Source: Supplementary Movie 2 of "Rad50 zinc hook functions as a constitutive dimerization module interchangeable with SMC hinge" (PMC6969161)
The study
The authors use high-speed atomic force microscopy (AFM) to film single Mre11/Rad50 complexes from human, yeast and bacteria in solution, and test Rad50 function in fission yeast. A complex has two Mre11 and two Rad50 molecules. Each Rad50 has a globular head, which binds Mre11, and a coiled-coil arm about 50 nm long ending in a zinc hook. Both the heads and the hooks are possible dimerization sites.

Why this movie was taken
It is part of the basic description of wild-type human Mre11/Rad50/Nbs1 (MRN), purified from insect cells; only a portion of the preparation contained Nbs1. Proteins are filmed on bare mica in buffer without ATP. There is no fluorescent marker: colour shows height, brighter being higher. Single panel, 590 ms per frame, clock from 0 to 52.51 s. Scale bar 50 nm. Whether the protein was pre-incubated on the mica or added during scanning is not stated for this movie.

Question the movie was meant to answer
What shapes do individual MRN complexes take in solution, how do they change over time, and at which ends are the two halves of a complex joined or apart?

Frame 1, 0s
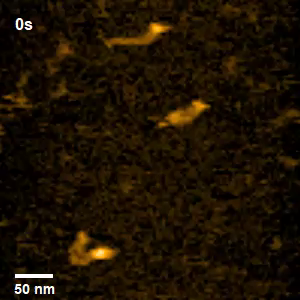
The human MRN complex finds DNA double-strand breaks, tethers and processes the ends, and helps activate the ATM checkpoint kinase. Two Rad50 molecules each fold into a long antiparallel coiled coil, with an ATPase head at one end and a zinc hook at the other. Mre11, the nuclease, binds the heads and can dimerize there; two hooks can also pair by sharing a zinc ion. ATP normally drives Rad50 head engagement, so without it any joined heads probably depend on Mre11 contacts. The experiment asks which of these interfaces holds and which opens, as lone complexes move on mica.

Three well-adsorbed particles already differ in shape. One has a tall globular end, probably Rad50 heads with Mre11, and a single thin, bent arm of roughly the expected coiled-coil length, suggesting two coils lying together. Another is a compact, elongated body whose ends cannot be assigned. The third has a tall globule leading into a sharply turned arm, either bent coils or two halves spread apart. Elsewhere, faint, streaky patches are probably protein moving or loosely attached during the scan, too indistinct to call a complex. Height cannot identify Nbs1, and one frame cannot show which joints are stable.

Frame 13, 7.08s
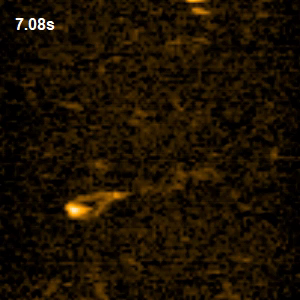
An MRN complex now shows a ring, with its two halves joined at both ends while the coiled coils bow apart between them. The tall globule, probably Rad50 heads with Mre11, leads into two arms that converge about 50 nm away on a small raised tip, probably the paired zinc hooks. The arm beside the globule is less distinct in the latest frame, but no head opening is established. Without ATP, Mre11 contacts probably hold the heads.

Before this ring appeared, the bent-armed complex curled its arm from an open V into a C and then an almost closed loop, within about 3.5 s. This favours flexible coils over a fixed kink. The single-armed complex kept its rod shape for nearly 6 s, so closely apposed coils can be stable on mica. The compact particle stayed compact, but its lobes shifted from view to view and one stood nearly apart at 1.8 s, probably because folded coils and head domains rearrange within it.

The earlier complexes did not dissociate: the scan area moved, shifting all particles together, out of view.

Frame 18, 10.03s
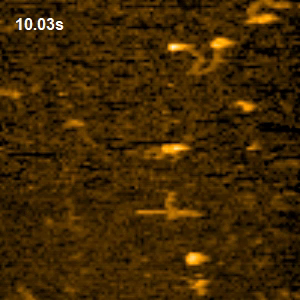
Another MRN complex now appears joined only at its hook end. Two tall globules, probably each a Rad50 head with Mre11, sit apart, and each sends a thin, curved arm to a shared apex, probably the paired zinc hooks. Both this complex's latest views, 0.6 s apart, show this V, so it is unlikely to be a scan flicker. Without ATP, the head-side Mre11 contact can evidently be absent while the hook joint holds, although two complexes touching at their tips could look similar. It was already open on entering view, so head separation itself was not seen.

A neighbouring particle keeps a small loop with a side projection for two frames, then appears only as a flattened bright body with a faint tail. The scan area was moving quickly at that moment, which flattens particles, so this is no clear sign that its coils folded. Another globule's short arm also changes shape. The earlier ring stayed closed until the moving scan area lost it, so closed and head-open forms coexist in this preparation.

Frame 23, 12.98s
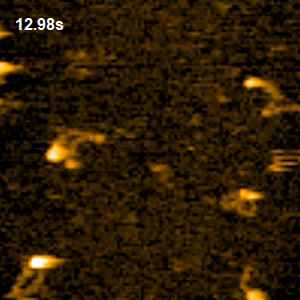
The head-open MRN complex keeps its hook joint while its arms swing around it, as expected if the paired zinc hooks act as a flexible hinge. For over 2 s its two globules stay apart while the coils bend and the V narrows. Then, within one frame, one arm swings outward: it now runs sideways from the shared tip, and its head, which should still be in view after the shift of the scan area, has left its former place. The tip still appears to connect both arms, so this favours one joined complex over two that merely touch, without proving it.

Head-joined forms enter view too. One tall globule carries two closely spaced arms reaching a common tip, with a small knob beside it that could be Nbs1 or another domain. Another globule sends out two separated arms, but their ends are cut off.

The looped particle shows its loop again within 0.6 s and keeps it, so its tightly curled shape is a lasting one.

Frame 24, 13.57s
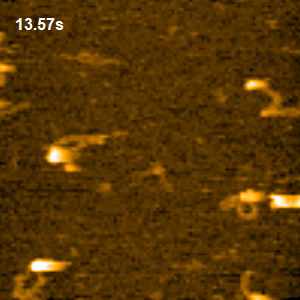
The head-open MRN complex holds its new shape, so the outward swing was a real change of conformation rather than a scan flicker. One coil still runs sideways from the shared tip to the edge of view, where its head is probably hidden. The other coil has bent more sharply but now meets the tip without a gap, strengthening the case for an intact hook joint acting as a hinge.

The head-joined complex with the side knob also flexes: its two arms lie closer together along their outer part, leaving a narrow gap near the globule. The coils can therefore approach each other while both ends appear joined. The knob persists, but its identity stays open. In the other two-armed complex, whose ends had been cut off, the arms now curve toward each other and seem to meet, suggesting a second ring, although the contact lies at the edge of view.

A tall body beside the looped particle, where only streaks lay nearby before, is probably mobile protein; its origin is unclear.

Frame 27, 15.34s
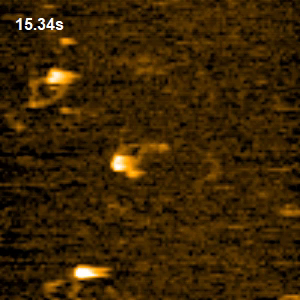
The head-open MRN complex kept its hook joint for as long as it could be followed, about 5 s since it first appeared. While the sideways coil and its bent partner flexed around the shared tip, neither pulled free and the visible head stayed alone. It then left view as the scan area moved, so it did not dissociate. The hook interface therefore seems to outlast considerable coil motion without help from the heads.

Another complex, previously mostly cut off, has now entered as a ring: a tall globule, probably heads plus Mre11, sends out two bowed coils that meet at the far tip.

In the complex with the side knob, the coils stay together toward the hook end but apart near the heads, a gap that has persisted for about 3 s. The knob shifts from slightly detached to touching the globule, as expected for a flexibly tethered domain, perhaps of Nbs1 or Mre11.

The tall body beside the looped particle vanished within one frame, which supports mobile protein.

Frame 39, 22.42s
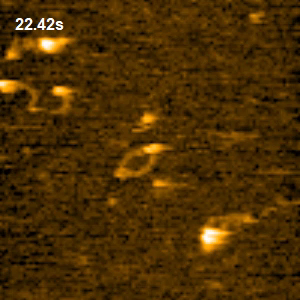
A second head-open MRN complex has come into view, so separated heads with a joined hook end are not a peculiarity of one molecule. It is not the earlier one returning: relative to the knobbed complex, which stayed in view throughout, it lies on the opposite side, nearly half a micrometre from where the first was. It began to appear at 16.5 s; since about 18 s both its heads have stayed apart while their curved coils met at the tip. Now a gap separates the coil ends at this tip. The hooks may have parted, but faint material could still bridge them, so one frame cannot establish opening.

The neighbouring ring stays closed at both ends while its coils bow and narrow. Its head globule becomes lower and smaller, either because the heads tilt or because a loosely bound subunit leaves; height cannot decide.

In the knobbed complex, the knob swings to the other side of the globule, detaching and touching again, as a flexibly tethered domain would. Its coils briefly come together almost into a single rod before the gap near the heads returns, so coil contact there is adjustable. The hooks still appear joined.

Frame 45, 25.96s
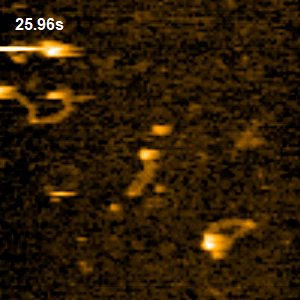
The second head-open MRN complex did not come apart: its coils look continuous again within one frame and remain joined for about 3 s. The gap at its tip was therefore probably a thin stretch of coil missed by the scan, although a very brief opening and rejoining cannot be excluded. A sharp corner persists where the coils meet, probably the paired hooks, while the coils flex and the heads stay apart. Its joint has now lasted more than 9 s since it began to enter view, longer than the first head-open complex could be followed.

The neighbouring ring narrows unevenly over the first 3 s, then its coils come together into a single rod below the globule. Rings and rods thus seem to be interchangeable states of one complex, differing in coil contact without visible separation at either end. How long the rod lasts is still unknown.

The knobbed complex shows the opposite motion, its closely apposed coils bowing apart again near the heads while still meeting at the hook end.

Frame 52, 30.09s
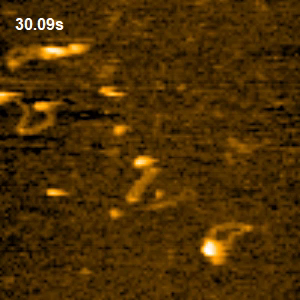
The second head-open MRN complex still holds its hook joint, now almost 14 s after it began to enter view. Its coils bend and the V narrows, and one arm stays curled like a J, tipping its head inward toward the other coil. The heads nonetheless do not visibly rejoin, so flexible coils alone may not quickly restore the head contact on mica.

The ring that had closed into a rod stays mostly rod-like for these 4 s. Its coils part slightly toward the hook end and come together again, with no lasting separation of the tip. Small globules keep changing place near its heads and once touch them. They could be Mre11 or Nbs1 on flexible tethers, perhaps lost from the shrunken head, or unrelated mobile protein.

In the farthest complex, a second globule emerges beside the tall one, separates briefly, then touches it again. Its coils do not visibly split with it, which favours a tethered domain over full head opening. The knobbed complex remains a ring.

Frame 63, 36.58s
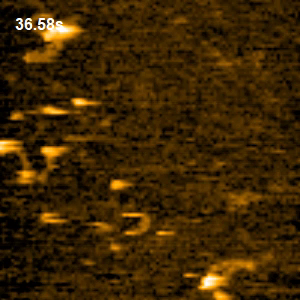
The second head-open MRN complex keeps its hook joint while its heads stay apart, about 20 s after it began to enter view. Its coils flex between V and broad U shapes but remain continuous through 35.4 s. The broken-looking arms in the latest frame are no evidence of opening, because the scan area moved during it and distorted every particle.

The complex that had closed into a rod bends progressively into a C over about 5 s without its coils visibly parting, so closely paired coils can still bend together. A small globule beside it persists, unassigned.

The knobbed complex's coils close along their outer half into a thin rod by about 34 s, but stay bowed apart next to the heads, so contact spreads only part of the way from the hook end. Its knob meanwhile moves away from the globule. In the farthest complex, the second globule detaches but stays nearby for several seconds. Its coils do not follow, supporting a tethered domain, perhaps Nbs1 or Mre11, although separately adsorbed protein remains possible.

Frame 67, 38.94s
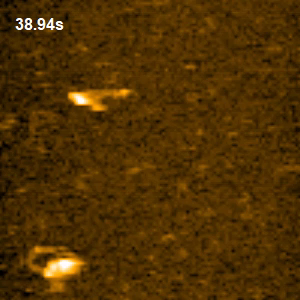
A newly entered MRN particle suggests the opposite open form: heads together, hooks apart. From its single tall globule, one coil-like arm loops back toward the globule while another, about one coil long, extends separately, and this two-sided shape lasts about 1.8 s before the latest frame. The loop then widens, while only a stub remains of the other arm, although the place it occupied is still in view; it may have folded in, joined the loop to make a ring, or been missed by the moving scan. Two Rad50 coils sharing a Mre11-held head could do this, and complexes with mutated hooks filmed in the same study do splay two arms from one head, one at times curling back. A ring and a rod from two complexes touching at their heads would look similar, however.

The second head-open complex regains continuous coils by 37.17 s, confirming that the scan distorted it. Its hook joint thus lasts more than 20 s from its entry, before the moving scan area carries it and the others away.

Another complex holds its shape for two frames: a tall globule with one arm of about full coil length and a shorter branch. The branch could be a folded second coil or another domain, so its hooks cannot be judged.

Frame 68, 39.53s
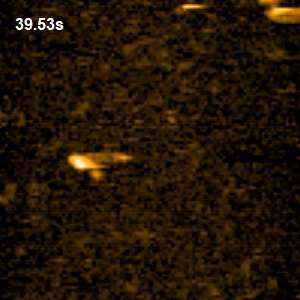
The branched MRN complex keeps its overall architecture: a tall globule, probably the Rad50 heads with Mre11, still carries one long coiled-coil arm with a raised far tip, which could be the hooks. The arm looks thin over part of its length, but the scan area moved again, so this is no sign of a break. The shorter branch now looks like a small knob barely connected to the globule, in nearly the same place relative to it as before. That leans toward a compact domain on a flexible linker, perhaps of Nbs1 or Mre11, rather than a folded second coil, although the moving scan could have cut the branch visually. If so, the long arm probably holds both coils close together.

The possible hook-open complex did not dissociate; the same displacement carries it out of view, leaving its hook state unresolved. Other particles now enter at the opposite edge, too incomplete to show which ends are joined.

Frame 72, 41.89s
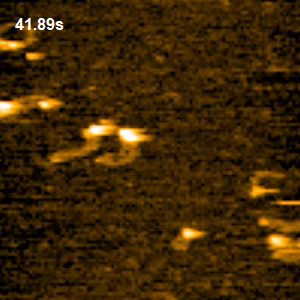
Two neighbouring MRN assemblies now show how bent coils can mimic an open dimer. Two tall globules, probably Rad50 heads with Mre11, lie almost side by side, and each carries its own curved coiled-coil arm. The arms' far ends stay apart in the two full views, 0.6 s apart. One complex with open hooks and loosened heads could do this, but parts of the right-hand arm look double, so two whole complexes with closely paired coils, lying head to head, seem more likely. Their arms flex: one straightens outward while the other curls beneath its neighbour.

The branched complex regains its full-length arm and raised tip before leaving view, confirming that its coil had not broken. Its side knob persists, still favouring a tethered domain.

The small particle with a short arm changes between a tight loop and a stub without shedding its globule, probably through coil folding or imperfect tracing. Complexes at the edges remain too incomplete to judge.

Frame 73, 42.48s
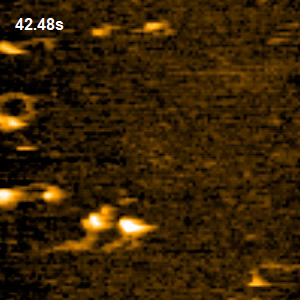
The paired MRN assemblies keep two tall heads, each with its own coiled-coil arm, and their far tips stay apart. A clearer gap now separates the heads. This slightly favours two neighbouring complexes over one hook-open complex, though contact too thin to trace cannot be excluded. The right-hand arm looks shorter and patchy and its curl is less distinct, but the scan area moved again, so this does not show breakage or refolding. A knob stands out more from the left head, where only a small bump showed before, probably a flexibly tethered Nbs1 or Mre11 domain.

At the near edge, another complex now shows a wide coil loop rising from its head and curving back, probably part of a ring, but the edge cuts it off. Below it, two globules remain linked by a thin arched coil and perhaps a fainter second strand. The farther globule could be a hook end or a second head. The small short-armed particle has left view with the shift.

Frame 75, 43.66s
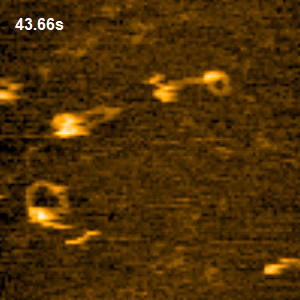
An MRN complex whose loop had been cut off by the edge of view now shows nearly its whole outline, and it is a ring, as suspected. From the tall globule, probably Rad50 heads with Mre11, two coiled coils bow widely apart and meet on the far side, where a raised corner may mark the paired hooks. One coil fades just before the head, but the scan area is still moving, so this does not establish opening. Material beneath the head changes shape in every view, probably a flexible domain or mobile protein.

The complex above it is also closed. Its two coils run to a shared tip, enclosing an oval that narrows within 0.6 s while both ends appear joined, so the coils again approach without visible separation.

Farther away, a thin coil-like strand links a globule, now two-lobed, to a small looped body. This could be a head-open dimer with one coil curled, or two touching complexes. The two side-by-side assemblies left view with the shift, unresolved.

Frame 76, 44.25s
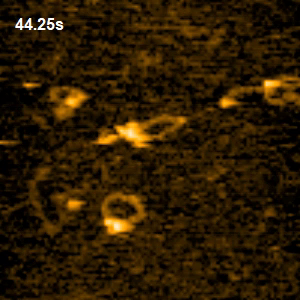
The MRN ring is now closed all the way round: both coils run unbroken from the tall globule, probably the Rad50 heads with Mre11, so the gap beside the head came from the moving scan. The ring is rounder and its raised corner has softened, so the position of the hooks is less clear, though nothing suggests they parted. The material beneath the head is gone and the head looks compact, which favours mobile protein or a domain folding back.

In the complex above, the coils bow apart into a wider oval while still meeting at the tip. A lobe now reaches out from its head, away from the coils, probably a flexibly tethered part of Mre11 or Nbs1. No coil follows it, so this is not clear head opening.

The linking strand farther away bends into an arch but stays attached to both bodies, and its two-lobed globule is now single. A faint, coil-like arc has entered near a separate globule; whether they belong together is unclear.

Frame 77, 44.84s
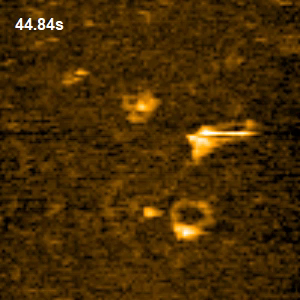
The MRN ring keeps both ends joined, now through a third view in about 1.2 s, so the closed form with widely bowed coils is more than a passing shape. Its coils still leave the tall globule, probably the Rad50 heads with Mre11, and meet on the far side, where a raised corner is visible again and remains the best candidate for the hooks. One coil looks thin near the head, but the scan area moved again, so this is no sign of opening.

The complex above rearranges at its head. The lobe that reached away from the coils is gone, and material now projects sideways, as a tethered Mre11 or Nbs1 domain might if it swung around. A scan streak covers the space between the coils, so only one is clearly traced to the tip and closure cannot be judged.

The faint arc has largely lost its outline while the nearby globule persists, leaving their connection unproven. The arched-strand assembly has probably left view with the shift.

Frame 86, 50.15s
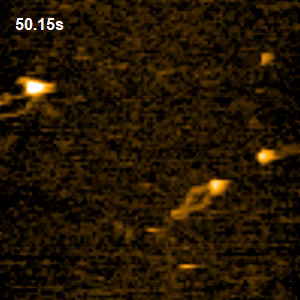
A newly entered MRN complex stays joined at both ends for about 3 s while its coils change how much they touch. From the tall globule, probably the Rad50 heads with Mre11, two coils run as a narrow oval to a shared tip. They draw closer, nearly meeting in places along their length, then bow apart near the head while lying together toward the hook end. Coil contact can therefore be partial and shifting, as in the knobbed complex, without either joint visibly opening.

Farther away, two separate globules stayed near each other for over 2 s, with coils below one forming a loop that changed from triangular to square and back. This could be a head-open dimer with joined hooks, but a ring beside another head would look similar.

A nearby globule changes place and outline and now seems to carry a faint arm, so it may be a loosely held complex. Another tall globule has just entered with two separated coils, cut off before their hooks can be judged. The earlier ring left with the shifting scan area.

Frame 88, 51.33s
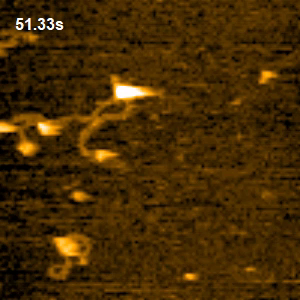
Several MRN complexes now lie so close together that their coils touch or cross, so individual hook joints cannot be assigned. The tall globule that had just entered, probably Rad50 heads with Mre11, sends out two coils that come together partway along. The space between them is small and indistinct at first, then a clear oval 0.6 s later. From where they meet, one strand runs toward a neighbouring globule and another curls into a J ending at a separate globule. This could be one complex with parted hooks, or a head-joined complex overlying a head-open neighbour. The second globule is more easily explained as another head than as a hook, but overlapping complexes are hard to exclude. The knob beside the tall head persists, as a tethered domain would.

The narrow oval complex widens as the shifting scan area carries it out of view, with its tip still closed; the scan motion may exaggerate the widening.

In a newly entered assembly, a globule carries one loop beside it and a smaller one beyond, probably tightly bent coils or two overlapping complexes.

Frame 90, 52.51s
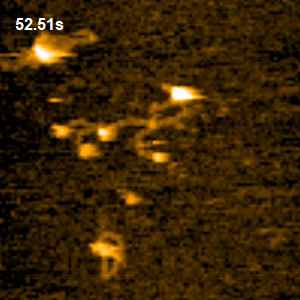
The crowded MRN complexes stay together for another 1.2 s, so their contacts are more than a momentary overlap, but which coils share a hook joint remains unresolved. The tall globule, probably Rad50 heads with Mre11, still sends out two coils that enclose an oval and meet at the same junction. From there, the J-shaped coil still curls to a separate globule and the other strand still runs toward the neighbours. These neighbours, now fully in view, are three globules linked by thin coils. More than two candidate heads favours several touching complexes over one hook-open dimer, though some globules may be tethered Nbs1 or Mre11 domains.

In the small looped assembly, the outer loop swings under the globule and stretches into a narrow oval while the other loop persists, consistent with flexible coils held at the globule. The moving scan may exaggerate this.

A tall particle with a broad arm enters, too indistinct to assign ends. The movie closes with hook-joined, head-open dimers well supported, and hook opening never clearly shown.

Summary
Human MRN appears here as two Rad50 arms that can be joined at their Mre11-bound heads and at their zinc hooks, with flexible coiled coils between. Without ATP, joined heads probably rely on Mre11 contacts. Early particles were rod-like, compact or bent (0 s), and a ring closed at both ends was clear by 7.08 s. By 10.03 s another complex had separate heads and coils meeting at one tip, probably paired hooks. One coil swung outward around that tip at 12.98 s, and the complex was followed to about 15 s. A second head-open complex, nearly half a micrometre from the first, entered from 16.5 s and kept its hook end joined to about 37 s, without its heads rejoining. An apparent break at 22.42 s was probably a missed stretch of coil. Meanwhile a ring zipped into a rod by 25.96 s, then bent into a C by 36.58 s. Other rings stayed closed, one widely bowed (43.66–44.84 s) and one narrow (to 50.15 s). The last complexes touched and overlapped (51.33–52.51 s).

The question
The movie answers it partly. MRN forms rings, rods and head-open V or U shapes. A ring became a rod through coil contact, without visible separation at either end, and other rings zipped and unzipped over part of their length within seconds (22.42–25.96 s, 30.09–36.58 s and to 50.15 s). Heads may be joined (7.08, 15.34, 43.66 s) or apart, in two separate molecules (9.44–14.75 s and 16.5–37 s), while the hook end stays joined in every complex that could be traced clearly. The hook joint of one molecule held for more than 20 s. This fits the very tight zinc binding measured for human hook fragments (PMC9569753). Hook opening was never established. The particle at 36.58–38.35 s is the best candidate, because mutants with defective hooks, filmed in the same study, also splay two arms from one head; but it, the pair at 41.89 s and the cluster at 52.51 s could each be touching complexes. Head opening itself was not seen, because both open complexes entered already open. The shifting scan area limits tracking, and neither hooks nor heads are labelled.

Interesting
1. *The coils zip and unzip without ATP or DNA.* Ring-to-rod changes are usually linked to ATP and DNA binding (PMC12446458), yet here one ring became a rod and the knobbed complex and the narrow ring changed contact over part of their length. Coil contact may therefore be intrinsically weak and adjustable, ready for DNA or nucleotide to bias it. I am fairly confident of the motion, less so that it is independent of mica. Crosslinking or single-molecule FRET between the coils in solution, with and without ATP and DNA, would test this.

2. *A small knob moves around the head.* It detached, changed sides and touched again (12.39–36.58 s). Another movie of the same study is described as showing small globules tethered to the MRN head. The knob could be Nbs1 or an Mre11 domain on a flexible linker: most of NBS1 and the end of MRE11 are too mobile or unstructured to resolve by cryo-EM (PMC12446458). The movement is clear, but the identity is a guess and mobile protein is possible. Compare preparations without Nbs1, tagged Nbs1 and Mre11 truncations.

3. *Separated heads did not rejoin, although the hooks apparently held them nearby.* Reassembly may need ATP or a particular head orientation, or mica may trap the heads apart. My confidence is modest: these are two complexes, followed for about 5 and 20 s. Measure head rejoining with ATP or a non-hydrolysable analogue, with Mre11 interface mutants and on softer surfaces.

